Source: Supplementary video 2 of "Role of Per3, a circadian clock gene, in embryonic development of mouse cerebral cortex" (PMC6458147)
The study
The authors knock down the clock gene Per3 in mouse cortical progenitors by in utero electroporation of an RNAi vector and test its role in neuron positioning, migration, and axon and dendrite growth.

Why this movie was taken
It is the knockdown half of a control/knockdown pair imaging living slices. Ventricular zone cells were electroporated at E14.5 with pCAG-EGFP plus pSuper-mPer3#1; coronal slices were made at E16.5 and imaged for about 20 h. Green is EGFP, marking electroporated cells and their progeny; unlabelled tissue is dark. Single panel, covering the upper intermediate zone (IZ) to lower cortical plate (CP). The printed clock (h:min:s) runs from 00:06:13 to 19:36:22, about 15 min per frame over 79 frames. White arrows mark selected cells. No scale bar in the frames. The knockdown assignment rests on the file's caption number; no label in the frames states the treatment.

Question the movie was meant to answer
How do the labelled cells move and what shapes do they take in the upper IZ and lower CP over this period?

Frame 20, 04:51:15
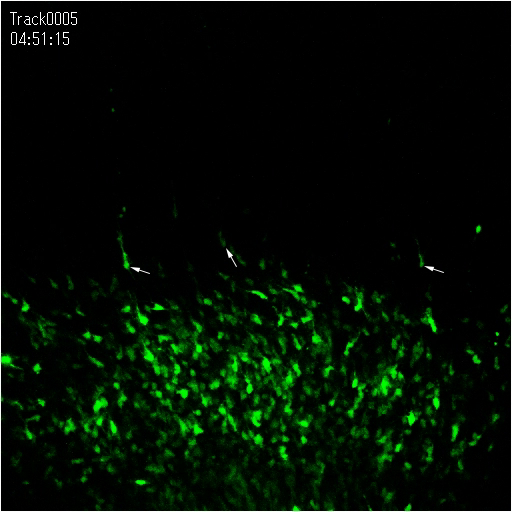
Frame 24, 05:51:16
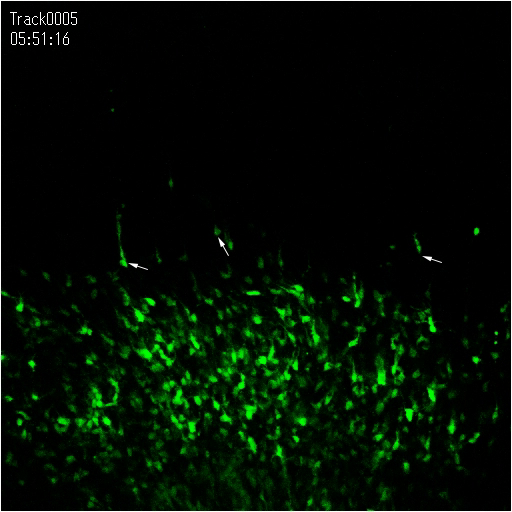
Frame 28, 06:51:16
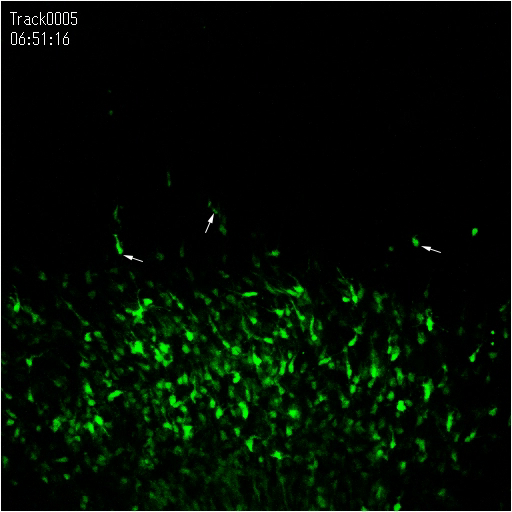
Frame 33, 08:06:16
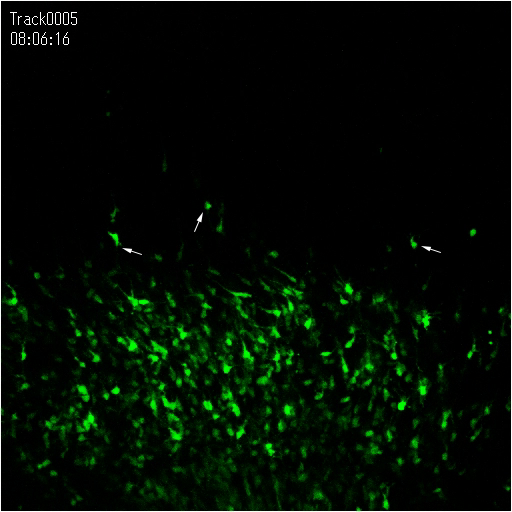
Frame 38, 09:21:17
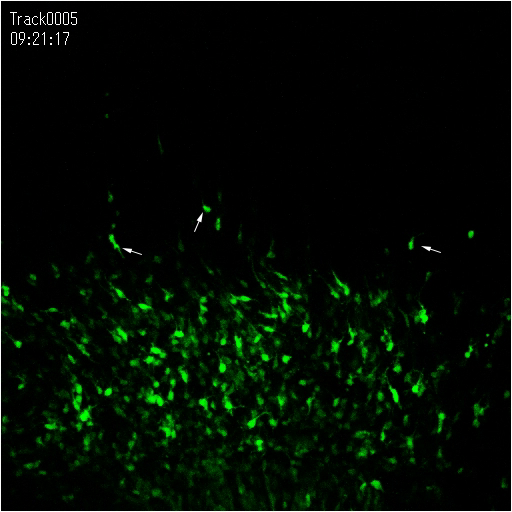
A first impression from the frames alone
The lead neuron stops at mid-plate, and later front-runners end near the same level, as if meeting a ceiling. In the frames, the farthest faint neuron runs pialward from about frame 16 to 43, pauses, makes one short advance around frames 52-56, then holds nearly the same level until the end, about five hours. At frame 79 the topmost cells at the left, centre and right lie close to that level, with label-free tissue still beyond. The notes describe this cell's runs but not its long final stop or the shared limit. Inference: it could be a boundary in the plate (packed older neurons, a change in adhesion), a shared late arrest after Per3 loss, fading slice health, or the limit of the in-focus slab. Because the tissue sinks toward the ventricle, a constant level may mean a slow creep rather than full arrest.

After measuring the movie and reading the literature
No ceiling shown: some followers still climbing
The front neuron of this brain slice seems to stop for five hours mostly because the tissue slides down as the cell creeps up, and three of the five later front cells that could be followed were clearly still climbing when the movie ended.

The first reader saw the front neuron run through the lower cortical plate, stop for about five hours, and be joined at the same level by later cells, as if under a ceiling. The path of that one neuron is real. A ceiling is not shown.

What could not be tested comes first. The movie ends as followers arrive, nothing marks the pia or the layers, and only one lead cell could be registered. Two findings lean the other way: the lead cell truly stalls for about 2.3 h (frames 66-75), and one of five followers levelled off, though about 30 px lower.

The lead cell runs to y 183, 115 and 100 px with flat stretches between. Four of four still spots sink toward the ventricle. Against the two spots beside its column, the lead gains 1.7+/-0.5 px/h over frames 57-79, compared with 18-23 px/h in runs. The constant level is therefore largely slow climbing cancelled by sinking, as the first reader suspected. It had paused or slowed at two lower heights too, which one fixed boundary would not predict.

Five followers survived a check of their tracks on image crops. Three were clearly climbing over the last five frames, at 13.0+/-1.7, 7.2+/-1.0 and 8.9+/-5.1 px/h; the fastest is at the lead's height. One had levelled off and one, also at that height, is undecided. So the near-equal heights at frame 79 include cells in transit. The spread of column tops does narrow at the end, but it narrows in the control as well.

In the control, two bipolar front cells hold for about 3 h, one at frames 22-35 and one at frames 67-78, while a neighbour of the second rises past its level. Drift there is small. A longer control hold belongs to a rounded cell and is not counted. Holds by front cells thus do not need Per3 loss, but with one slice per condition I did not compare how often they occur. Videos 3 and 4 were only viewed.

The source paper reports stranding at the IZ/CP boundary and slower plate migration, and about half of knockdown cells in the top bin at P2, which does not fit an absolute barrier. A review describes repeated saltatory movement and a transient pause near the top of the plate, so pauses are ordinary.

Best explanation: stop-and-go locomotion in a sinking slice, seen at an arbitrary end point (about 80%). Tracks, drift and the climb of three followers are seen. That the spots mark the lead cell's tissue is inferred, and the cause of the pauses is untested.

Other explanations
1. Physical or adhesive ceiling: for, the lead's late slowing, the centre x212 cell level in its last two frames at y 106, and the close heights at f79; against, x413 reaches that height at 13.0+/-1.7 px/h without slowing, the lead also stopped at two lower heights, x227 levelled 30 px lower, and the level is constant in the image, not in the tissue. About 5%.
2. Shared late arrest after Per3 loss: for, the lead stall and x227; against, 3 of 5 followers climbing, and about 3 h holds in 2 control bipolar cells. Rates of pausing were not compared between conditions (one slice each). About 5%.
3. Fading slice health: against, 3 of 5 followers run to the last frame and signal keeps entering the upper region (mean 1.2 to 3.0). About 2%.
4. Limit of the in-focus slab: the lead stays visible to f79, often brighter in holds (about 60) than runs (about 30); cells leaving focus higher up cannot be excluded. About 3%.
5. The lead cell had finished migrating or was failing: it keeps an elongated shape to f79 and gains on the spots over f70-79 (3.6+/-1.6), but the raw last-five-frame rate is not above zero. About 5%.

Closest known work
Nearest: PMC7644909 (opened by passages), a review describing repeated saltatory movement of bipolar neurons in the plate and a transient pause near the top of the plate before terminal translocation. Same: run-pause-run. Differs: no Per3, and its packed zone lies at the top of the plate, which this movie does not mark.
PMC3904877 (opened by passages): L1cam knockdown slice imaging, slower locomotion in the IZ and disturbed terminal translocation; different gene, no ceiling in the passages read.
PMC5709915 (opened by passages): Munc18-1 knockdown, same E14.5/E16.5 design, cells stranded around the IZ; different gene.
PMC6458147 (source, opened): slower Per3-deficient cells in the plate; no ceiling.
PMC6927953 (not opened, abstract opening only): NEUROD2 and localisation in the upper plate.
Left as new: nothing that the evidence supports; only the description of one cell's pauses in this movie.

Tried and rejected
My first version said that all followers were still rising (6 of 6) and used three control holds; the crop check cut this to 3 of 5 and two clean control bipolar cells. Dropped: main x256 (overlapping cells), control x294 (marker on a leading process), control x18 (compact round spot, not clearly a neuron), the speed of control x111 (marker jumps) and the late hold of x460 (rounded cell).
Spread of column tops falls at the end in the knockdown (SD 38 at f70 to 25 at f79), which favours convergence, but it also falls in the control (22.9 to 14.8). No formal chance test of the final heights was run.
Control drift rests on one round spot (both seeds converged on it): -0.8+/-0.3 px/h over f57-78, less than in the knockdown, so the control holds are nearly true holds.
The spot tracking in a check used a wrong start point and was redone in a check. Frame means, frame differences and lead brightness do not explain the hold. Control frame 24 is dark and was not relied upon.

